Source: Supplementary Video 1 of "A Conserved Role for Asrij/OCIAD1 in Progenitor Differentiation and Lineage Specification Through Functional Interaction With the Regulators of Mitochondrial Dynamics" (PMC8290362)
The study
The authors use Drosophila larval blood cells and the lymph gland (the larval blood-forming organ), together with human embryonic stem cells, to ask whether the protein Asrij (OCIAD1 in humans) has a part in mitochondrial shape and dynamics and in blood progenitor fate.

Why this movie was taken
It is the live-imaging comparison of circulating larval hemocytes (blood cells) with and without asrij knockdown. Left panel, labelled Control: e33CGal4 > UAS mito-GFP. Right panel, labelled arj KD: e33CGal4 driving UAS mito-GFP and UAS arj RNAi. The grey signal is GFP targeted to mitochondria. Hemocytes were taken from larval hemolymph, left to attach to coverslips in serum-free medium and imaged on a confocal microscope at 25°C, with autofocus correcting focal drift. One frame every 10 s; the printed clock runs from 0 to 280 s. No scale bar is visible in the frames supplied.

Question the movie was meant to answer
How do the shape and arrangement of the mitochondria in each cell behave over time, and does this differ between control and asrij-knockdown hemocytes?

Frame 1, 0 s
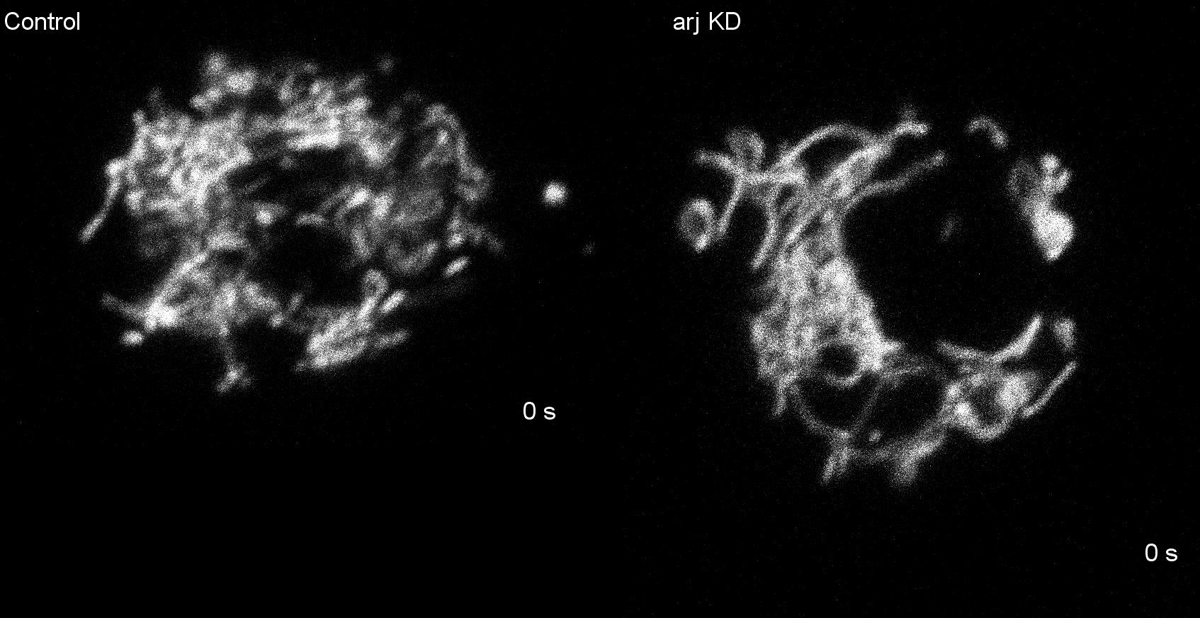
These two larval hemocytes, each attached to glass, carry mitochondria arranged very differently at the outset. A hemocyte's mitochondria are a population in flux: in flies generally, Marf joins outer membranes and Opa1 inner ones (PMC8880953), Drp1 cuts tubules, and motors carry the organelles along the cytoskeleton. The balance sets whether they exist as separate short units or as long, connected tubules, which affects how they share contents, make ATP and are cleared. Mito-GFP marks the organelles, so the movie can test whether lowering Asrij shifts that balance or changes their movement.

The control cell packs a mixed crowd around unlabelled areas that probably include the nucleus: short rods and dots where single organelles can be told apart, but also longer filaments at its margin, a small looped filament and bundles too dense to resolve. In the arj KD cell, long, smooth tubules curve through the cytoplasm, some closing into rings or loops, and a dense mesh lies beside a large mitochondria-free region, perhaps nucleus or vacuole. This would fit reduced fission or excess fusion after Asrij loss, but one frame shows form, not rates. Crossing tubules can also pass for branches, and differences in cell spreading or focal plane could contribute, with only one cell per genotype.

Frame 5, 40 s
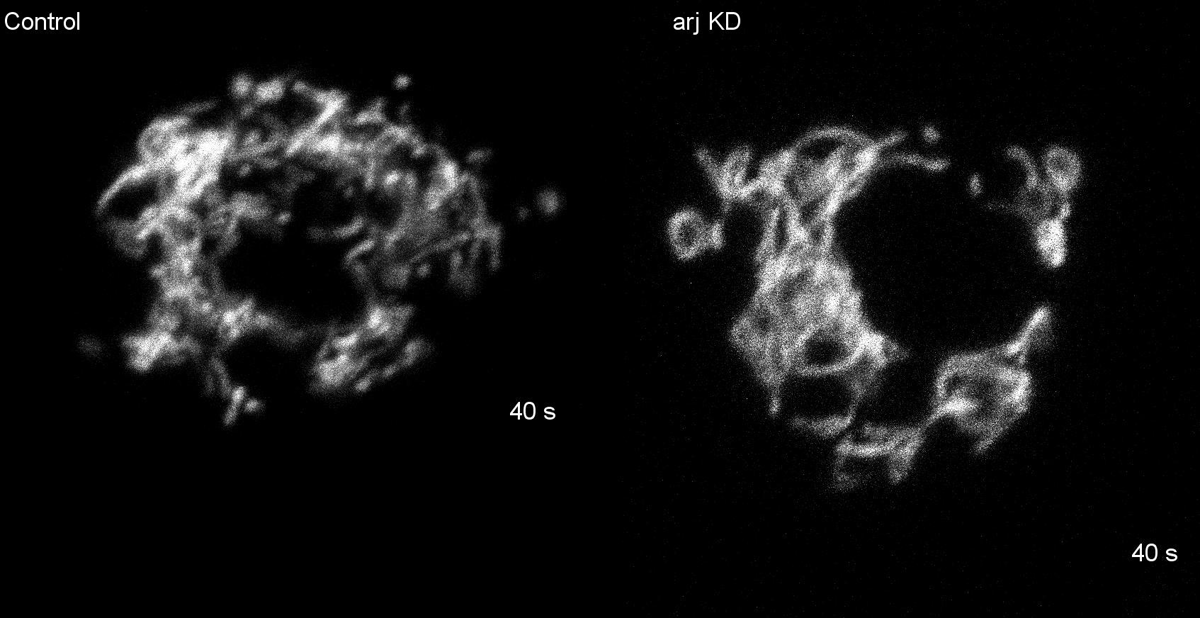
Both cells are rearranging their mitochondria within tens of seconds, but the arj KD network keeps its overall layout better. In the control, the packed mitochondria shift and re-bundle so much between 10-s frames that few can be followed. The central organelle-free area becomes clearer, though a focal shift probably contributes, since an isolated round mito-GFP body beyond the main crowd loses more than half its brightness.

In the knockdown cell, the marginal ring, dense mesh and large empty region persist while tubules bend. Below the mesh, of the two long loops seen at the start, the one nearer the mesh keeps its outline, while the upper arc of the other, which ran across to the lower cluster, fades and leaves a gap. A strand along the outer side stays attached to the cluster, so the connection is thinned rather than abolished; retraction, fission or movement out of plane could each remove the arc. One short mitochondrion travels across the empty region toward its edge, so that space is probably passable cytoplasm, or cytoplasm overlying a vacuole or nucleus. Motility therefore survives knockdown; no fission or fusion event is clear in either cell.

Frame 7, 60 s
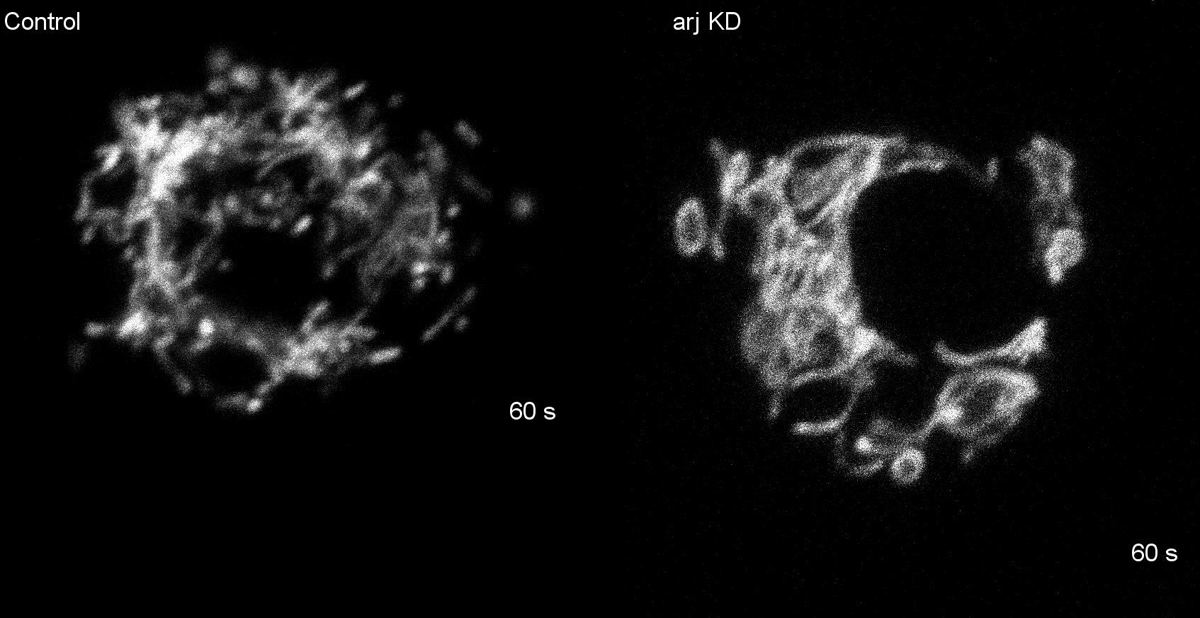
The knockdown mitochondria keep bending and repositioning as connected tubules, while the control population goes on reshuffling as smaller units. In the control, discrete short rods become visible around one flank by 50 s and persist there, rearranged, at 60 s, fitting outward transport or entry into the focal plane; one rod also stands alone by the central clearing.

In the arj KD cell, the detached marginal ring narrows to an oval and a gap opens beside it, while the loose arc and ring across the empty region draw into a compact mesh. A small closed ring appears beside the lower cluster, probably a curling or rotating tubule, though pinching off is possible. An upper tubule extends around the empty region toward the travelling short mitochondrion, but fusion is unresolved. The tubules now hug a smooth, round boundary, so a nucleus or vacuole seems likelier than the open cytoplasm I favoured earlier. Motor pulling and cytoskeletal forces could explain this remodelling without a change in fission or fusion.

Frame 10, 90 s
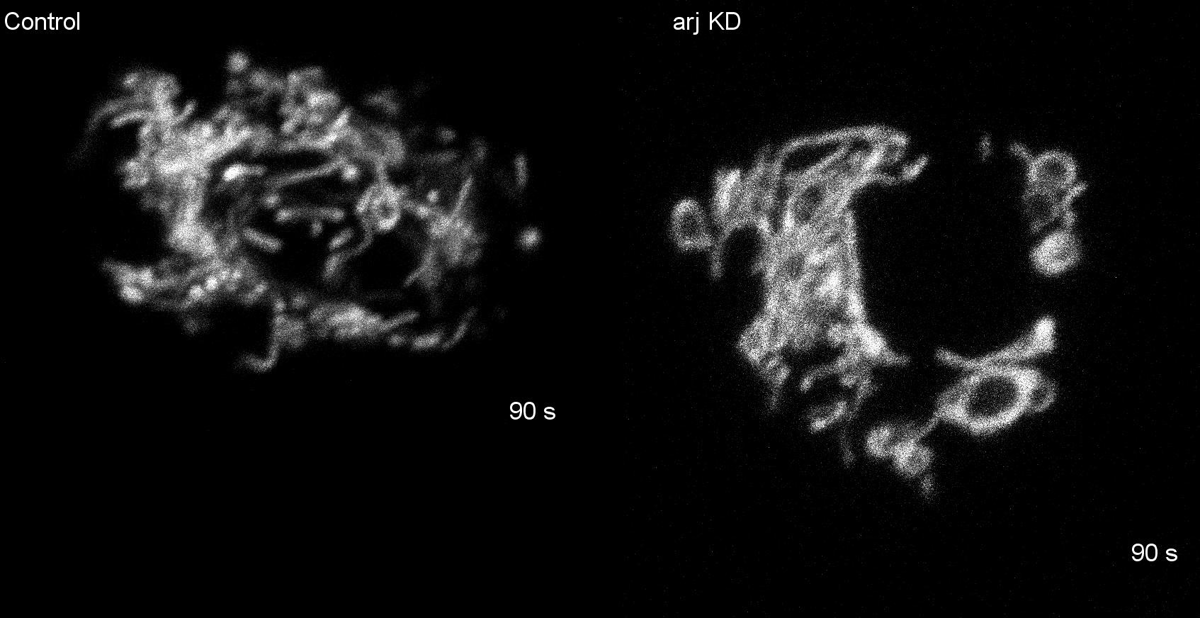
The control cell now carries mitochondria across much of its central clearing, while the arj KD cell reshapes tubules around a still-empty one. In the control, rods and a longer filament appear in the clearing by 70 s and change position and angle in every frame, and a ring at its edge persists to 90 s. Organelles may be moving over or under the nucleus, but the isolated round body beyond the main crowd brightens too at 80 s, so a focal shift probably contributes. Either way, this cell also contains filaments and rings, so neither form is unique to knockdown.

In the knockdown cell, the upper tubule pulls back from the short mitochondrion and curls at its tip, so the approach I noted produced no lasting fusion. An arm from the mesh likewise nearly meets an arm of the lower cluster at 70 s, then leaves a wider gap by 90 s. The lower cluster opens into a thick-walled ring, and the loops below the mesh give way to short pieces by 80–90 s. Fission could do this, as could tubules tilting out of plane; no cut is resolved. Knockdown mitochondria therefore remain mobile and may still divide, which argues against a simply frozen network.

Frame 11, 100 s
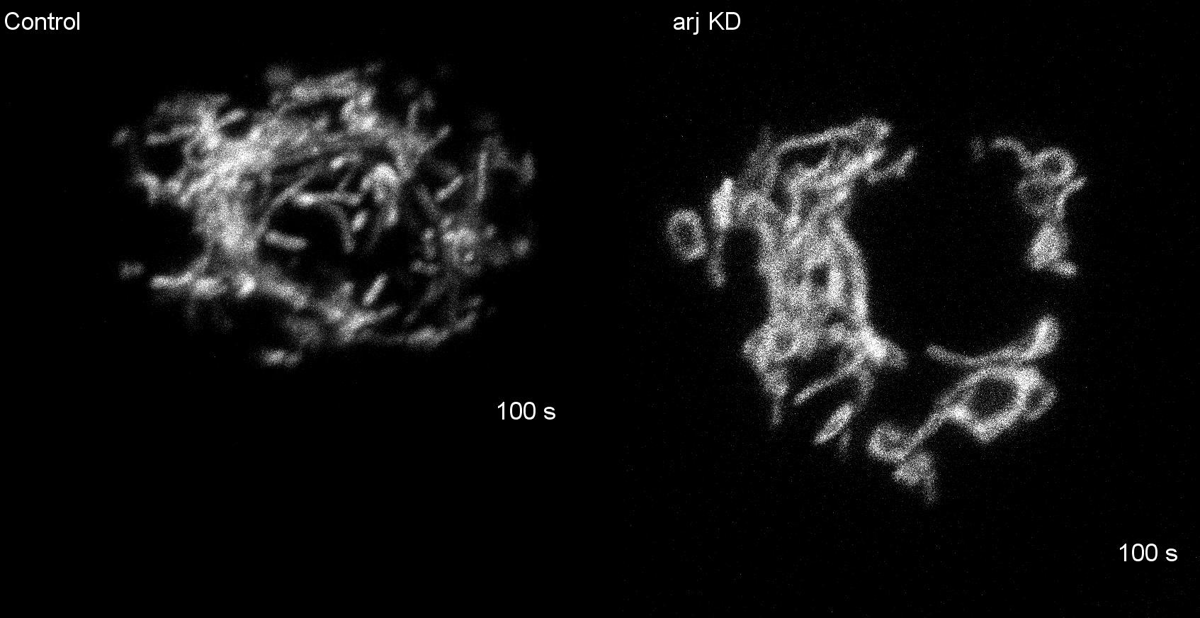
Control mitochondria again exchange positions and contacts within 10 s, and much of the population also shifts together toward the isolated body, whereas the knockdown cell keeps its arrangement while individual tubules extend and straighten. The control's shift is about half a rod length, while the isolated body moves the other way, so the cell itself is probably moving or changing shape rather than the stage drifting. The ring beside the central clearing gives way to an open arch, so it was probably a curled filament rather than a stable closed loop, although a tilt out of plane could look the same. One rod in the clearing travels with the shifting population, keeping its orientation, while its neighbours form a branched figure, either by contact, fusion or simple overlap.

In the arj KD cell, a tubule from the small rings across the empty region now reaches to, or almost to, the short mitochondrion, making this a better fusion candidate than the earlier approach. The thin thread from the thick-walled ring to the lower cluster becomes a stout tubule. Below the mesh, short pieces now appear as longer, straighter rods, weakening my suggestion of fission there; tilting or motor-driven stretching fits as well.

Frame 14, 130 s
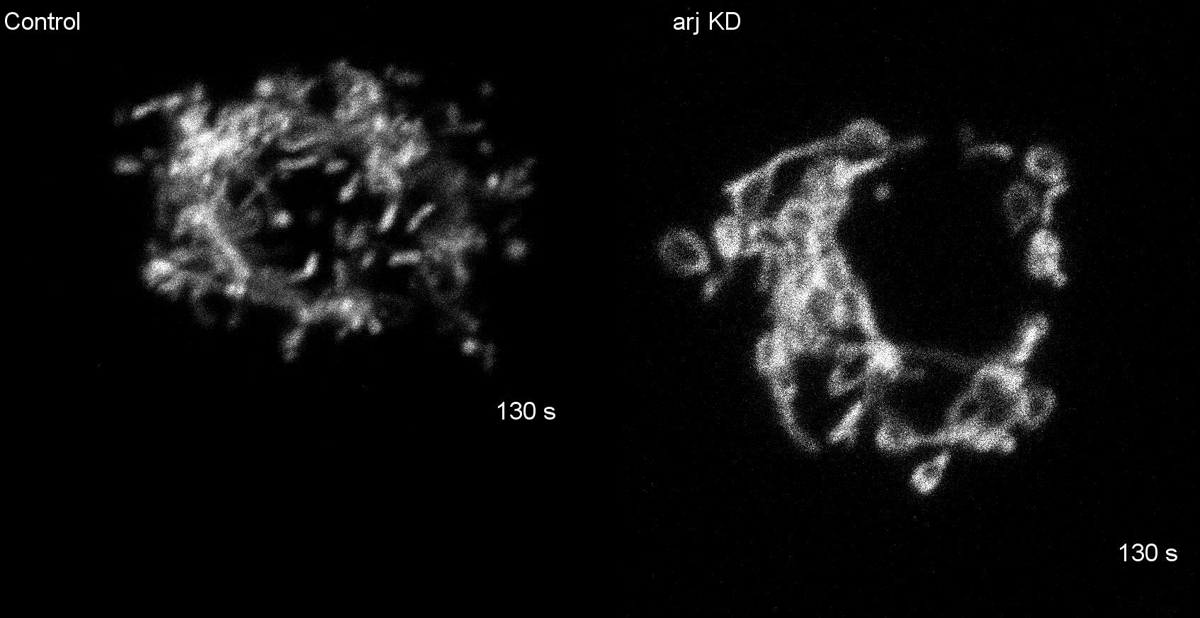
The control's mitochondria keep trading contacts and include many separate short rods, while knockdown tubules remake links and round into rings. In the control clearing, the branched figure breaks up by 120 s into rods and a dot that scatter further by 130 s, so it was probably overlap or brief contact; fission of fused tubules would look similar.

In the arj KD cell, an arm from the lower cluster curves toward the mesh, then spans the gap as a dim, thin thread. Contact or fusion is possible, and stretching or a focal change could explain the thinning. A teardrop-shaped body separates from the cluster by 120 s, and a tiny mitochondrion persists beside the mesh from 110 s. Across the empty region, a gap now parts the tubule that pointed at the short mitochondrion from its ring, while the short mitochondrion itself blurs and fades, probably leaving the focal plane. The separations are fission candidates, so division may continue. The marginal ring widens and the tip of the outer upper tubule rounds into a bulb. In other cells, such rings can accompany loss of membrane potential (PMC5762872), so stress from imaging light might contribute.

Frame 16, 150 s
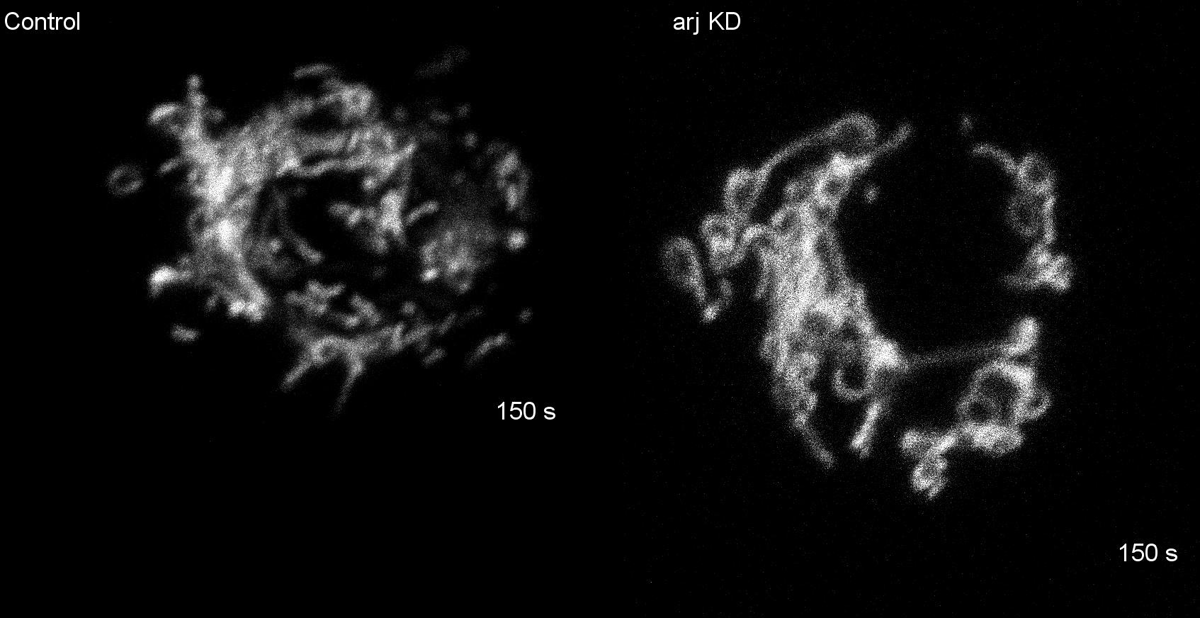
The arj KD network is re-establishing contacts that looked broken, while the control again rebuilds its arrangement within 10 s. In the knockdown cell, the teardrop-shaped body meets the lower cluster by 140 s and lies against it at 150 s, and across the empty region the parted tubule again reaches its ring. These two fission candidates from my last note therefore left no lasting separation; tilt or brief detachment followed by contact or re-fusion could explain both. The thin thread from the mesh persists and by 150 s runs straight and about three times brighter at its weakest point to the stub above the cluster, strengthening the case for a real, perhaps tensioned, connection, though shared matrix is untested. The outer upper tubule rounds into a ring at its base.

In the control, filaments at the lower margin form a loop at 140 s that becomes two prongs by 150 s, while rods in the clearing gather on one side. Motor-driven sliding, real joining or focal change could produce this; longer control filaments again blur the contrast between genotypes.

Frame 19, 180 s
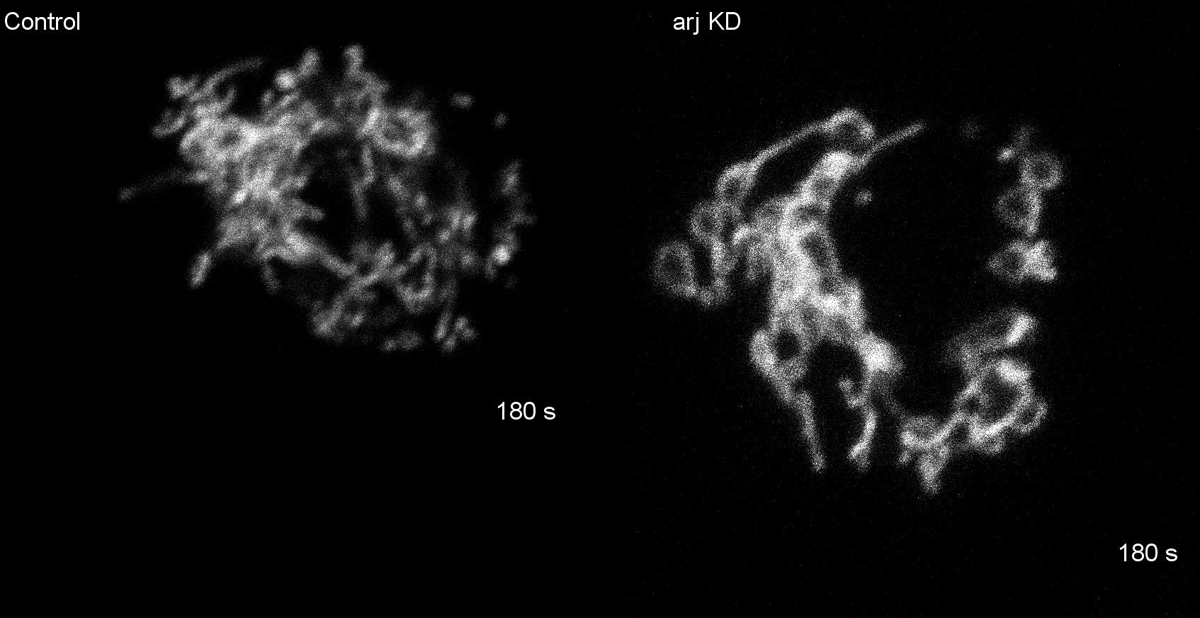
The knockdown network exchanges one link for another over these 30 s. The thin thread between mesh and stub is gone by 160 s, leaving a short arm on the stub that broadens into a wedge by 180 s. Rupture under tension, fission or detachment of a touching tip would all fit; tilt out of plane is less likely, since the gap lasts through 180 s. Meanwhile a second, dim thread appears lower down, where there was a dark gap at 150 s, and by 170–180 s it joins the underside of the mesh to the lower cluster, through outgrowth, fusion or entry into focus. The mesh and cluster may thus stay linked by a different route. Across the empty region, the tubule that pointed at the short mitochondrion shortens to a small piece beside its ring, and the two rings already there and the clump below become more clearly outlined, with gaps between, probably by curling and local division. The main mesh persists while holes open within it.

In the control, the long filaments bordering the clearing disappear by 170 s, while rings and crossing filaments appear by 180 s, making this cell look more network-like, although focal change and overlap could contribute.

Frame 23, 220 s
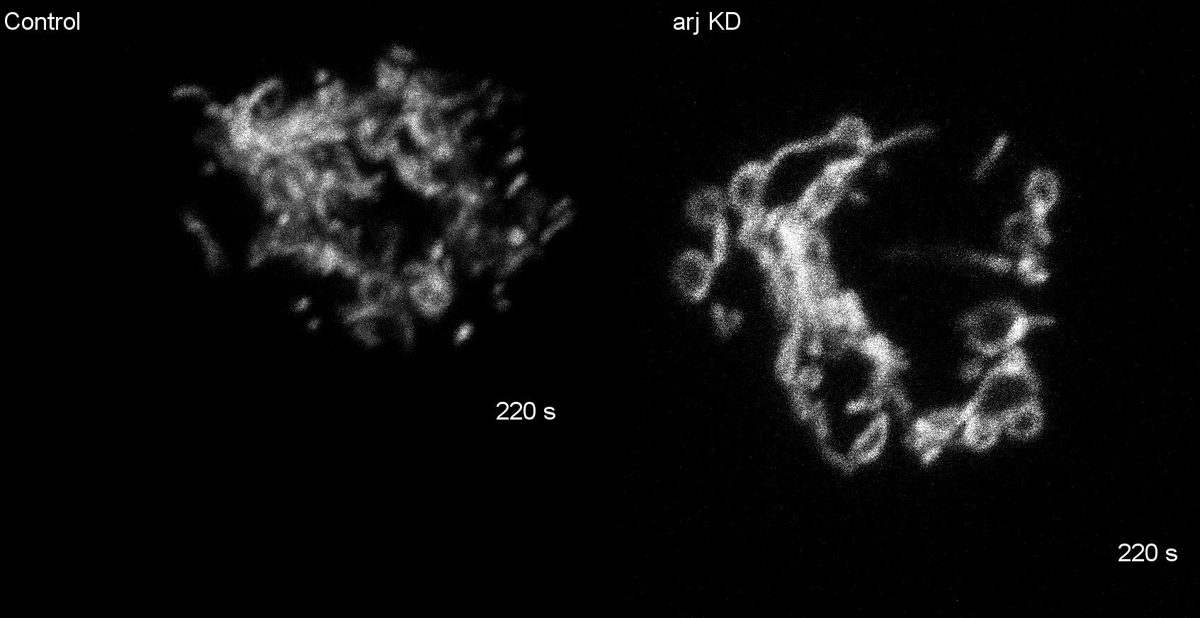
The knockdown network is both making and losing links, with most of the change after 190 s. Below the mesh, the two hanging tubules curve together by 210 s and form a nearly continuous loop at 220 s, a good candidate for end-to-end fusion, though shared matrix is untested. The lower thread between mesh and cluster persists. Near the marginal ring, a small body separates from a tubule's lower end and stays apart through 220 s, which fits fission. Across the empty region, the ring opens by 210 s into a tubule continuous with the rod beside it, and at 220 s a closed ring and a free rod are back. That fits transient fusion and division, as paired events within tens of seconds in HeLa cells (PMC3359327), but tilt or contact could look the same. A thin tubule also extends from the small clump far into the empty region, continuous with it at 210 s and almost parted at 220 s, so mitochondria can at least pass over or under any nucleus or vacuole there.

In the control, the mitochondrial crowd shifts by about a rod length between 180 and 210 s, withdrawing from one side and leaving isolated rods behind, as if that edge were retracting. The rings and crossing filaments of 180 s do not last, and more separate short rods and dots lie around the margin by 220 s.

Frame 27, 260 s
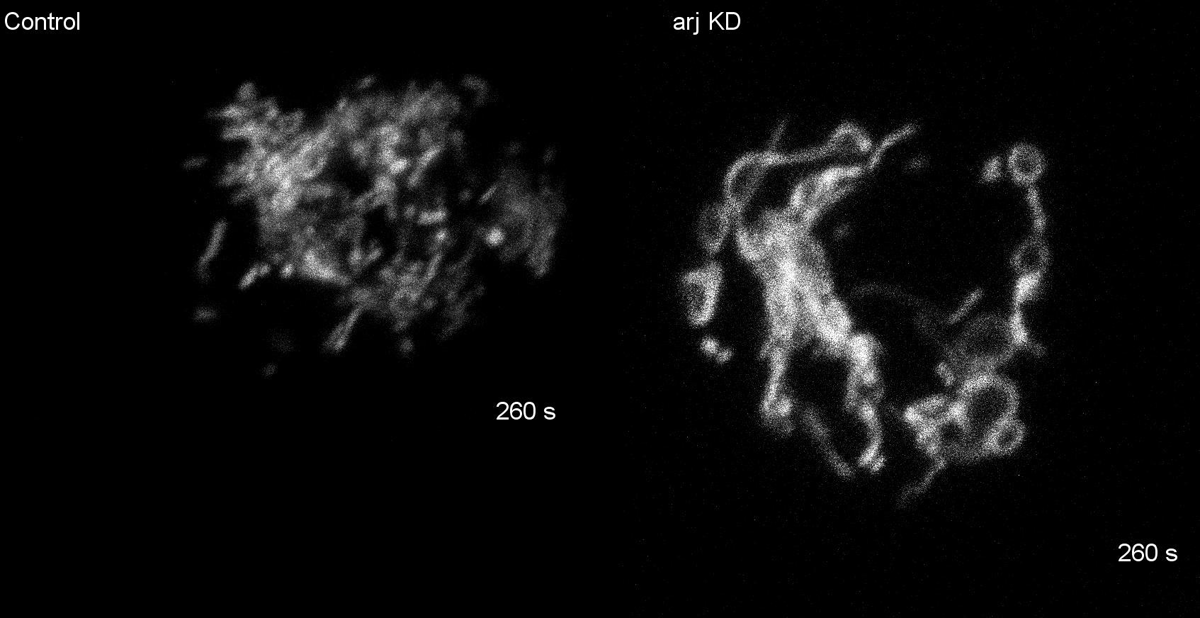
The knockdown network keeps trading links, and the loop below the mesh, my fusion candidate at 220 s, does not last as a closed form. Its base thins at 240 s, closes at 250 s and thins again by 260 s, while from 250 s the upper end of the outer arm comes away from the mesh strand it hung from, leaving a dim segment. Touching ends that slip apart, fission or tilt could each do this. Across the empty region, the reverse happens: between 240 and 260 s the rings and clump join through thin threads into an almost continuous chain reaching the lower cluster, so fusion or tethering probably still operates there. The lower thread from the mesh is clearest at 240 s, then dims.

The long thin tubule in the empty region now has a clear gap from the clump it extended from and swings as a free piece, which fits fission at its base. By 260 s it appears as a dim arc and a brighter rod, probably its two halves, bent or divided. The lower cluster pushes out a thin tubule, probably motor-pulled. The small body by the marginal ring stays apart, supporting fission.

Control rods refill the central clearing by 250–260 s, though one flank blurs, so focus probably contributes.

